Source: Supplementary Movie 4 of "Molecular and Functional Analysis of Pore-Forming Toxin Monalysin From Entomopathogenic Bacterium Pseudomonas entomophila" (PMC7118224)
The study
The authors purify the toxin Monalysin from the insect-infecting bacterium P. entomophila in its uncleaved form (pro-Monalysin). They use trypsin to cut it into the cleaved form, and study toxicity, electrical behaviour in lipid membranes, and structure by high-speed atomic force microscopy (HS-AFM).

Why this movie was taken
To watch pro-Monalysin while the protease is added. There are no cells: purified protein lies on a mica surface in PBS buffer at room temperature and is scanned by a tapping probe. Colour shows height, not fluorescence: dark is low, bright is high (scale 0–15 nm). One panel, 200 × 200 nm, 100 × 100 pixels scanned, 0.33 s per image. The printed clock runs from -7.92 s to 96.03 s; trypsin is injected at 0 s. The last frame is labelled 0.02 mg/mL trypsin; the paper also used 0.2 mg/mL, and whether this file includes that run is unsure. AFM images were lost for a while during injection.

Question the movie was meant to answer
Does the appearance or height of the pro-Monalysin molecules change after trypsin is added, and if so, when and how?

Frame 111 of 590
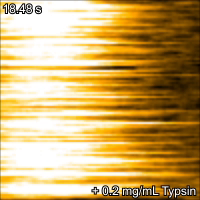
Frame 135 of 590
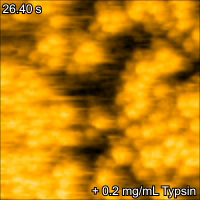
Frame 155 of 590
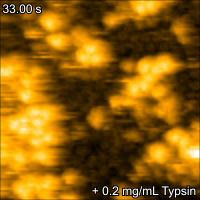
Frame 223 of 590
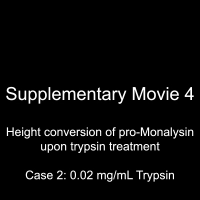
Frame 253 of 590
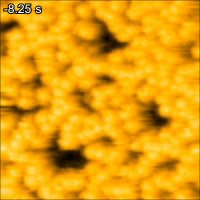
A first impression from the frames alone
Isolated 7-8 nm particles outlast the crowded clusters and stay fixed in place. Seen: the channel particle is fully exposed by frame 155 yet keeps its place through frame 215, and about eight particles of similar intermediate height barely change from 184 to 215 while the taller clusters erode to nothing. Before trypsin, edge particles shifted within about a second. This cuts against a simple rule that exposed particles go first by trypsin or tip. Inference: they may be a distinct state, such as a stacked pair of low discs, a partly cut 18-mer jammed on the carpet, or a defective assembly that cannot separate.

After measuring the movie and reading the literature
Leftover bumps after trypsin may be inert debris
After the protease turns the tall toxin particles into low discs, about seven medium-height bumps stay unchanged to the end of the 0.2 mg/mL run; somewhat lower bumps also lie on toxin that was cleaved beforehand, so debris or spare discs are more likely than a resistant state, but their identity is untested.

What these bumps are could not be tested: ring shape is not resolved and the recording stops soon after the tall particles are gone. What follows on cause is inference.

Seen. When 0.2 mg/mL trypsin acts on pro-Monalysin, tall stacked discs give way to a packed carpet of single discs. A few lower bumps remain, eight main ones at 6.0-7.6 nm above the carpet at frame 215, four of them cut by the edge. Tracked from frame 165 to 220, 5 of 10 mid-height objects last against 0 of 14 tall ones; from frame 190, 7 of 7 against 0 of 3. The survivors keep their height within 1 nm. So the contrast is real in this run, but early mid-height objects are lost too.

Their stillness is less special than it looked. Their raw paths wander largely with the carpet, which also keeps its pattern. The surface as a whole is somewhat stiller late (correlation at 12 frames 0.77-0.83, against 0.67-0.69 before trypsin). Jump rates of single particles before trypsin were not measured.

Are they toxin that resists the protease? Lasting bumps also lie on toxin cleaved beforehand: in Movie 6, 42 of 65 track starts last a 50-frame window, some objects being counted again. One lasts in Movie 5d without trypsin. The authors name bright spots on active toxin adsorbed debris. Debris, or surplus discs left on a full carpet, is therefore the best account, at about 60%.

Three measurements speak against it. The 0.2 mg/mL bumps are taller, median 6.9 nm against 5.1 nm in Movie 6, where only 9% of readings exceed 6 nm. A third of the Movie 6 objects do not last. And the 0.02 mg/mL run repeats the finding only partly: 0 of 6, 2 of 4, 2 of 8 and 3 of 5 mid-height objects last from frames 480, 500, 520 and 540, although tracking often fails in those crowded frames. A trapped or defective assembly thus stays possible, at 22%.

The paper shows the bumps in Fig. 5A, and the curve in Fig. 5C flattens near 0.1. My area above a low cut ends at 0.07-0.085 when almost nothing tall is left, so that floor may count bumps and not uncut toxin. This depends on where the authors set zero and cut. It is a small caution about a plot, from one run, and the main thing left as new.

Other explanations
1) Distinct or trapped toxin assembly (partly cut, defective, or tilted 16-mer; the reader's 18-mer is not this paper's count): 22%. For: +6 to +8 nm is above one disc and above nearly all Movie 6 objects; low bumps stand beside tall clusters early. Against: real double discs in the same frames read +10 to +12; lasting mid-height bumps also exist on pre-cleaved toxin. A stacked pair of low discs overlaps with the best explanation.
2) Trypsin aggregates: 8%. Against: one lasting object without trypsin (Movie 5d), several bumps present as the image returns. But Movie 6 toxin had met trypsin, so it is not a trypsin-free control.
3) Ordinary pro-forms still decaying slowly: 6%. Against: tall 0 of 14 left, heights flat. The tail after frame 165 is only about 18 s.
4) Tip or display artefact: 4%. Against: objects have different shapes, move with the carpet, constant height above it.

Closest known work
PMC7118224 (source; passages, Figs. 4, 5, 7 and supplement text opened): residues visible in Fig. 5A and in the floor of Fig. 5C; similar spots on active toxin named debris. Left as new: only the lifetime contrast in one run and the caution about the floor.
PMC5684232 (passages opened): HS-AFM of the proteasome alpha7 double ring splitting into half-height single rings. Same: stacked rings separating. Differs: alpha6 trigger, no protease; the passages read do not describe lasting residues on a packed carpet.
PMC3182943 (not opened; abstract): Monalysin needs N-terminal cleavage and forms oligomers. The pro-form crystal/cryo-EM paper was not found.

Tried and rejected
Absolute display height (zero floats). Raw displacement (drift). Hand-picked tracks in Movie 6, replaced by tracking all maxima. Back-tracks before about frame 180 of edge and double objects jump to tall neighbours, so they are not evidence of conversion; Movie 5c tracks jump to a retreating edge. Pre-trypsin single-particle tracking was uninformative: no carpet baseline, so the height classes mean nothing there. My earlier claim that the 0.02 mg/mL run repeats the finding rested on one hand-picked object with +5.3 to +5.9 nm from frame 479 to 569; full tracking narrows it. The earlier 75% is lowered to 60% because of the height mismatch. No closer paper in six searches.

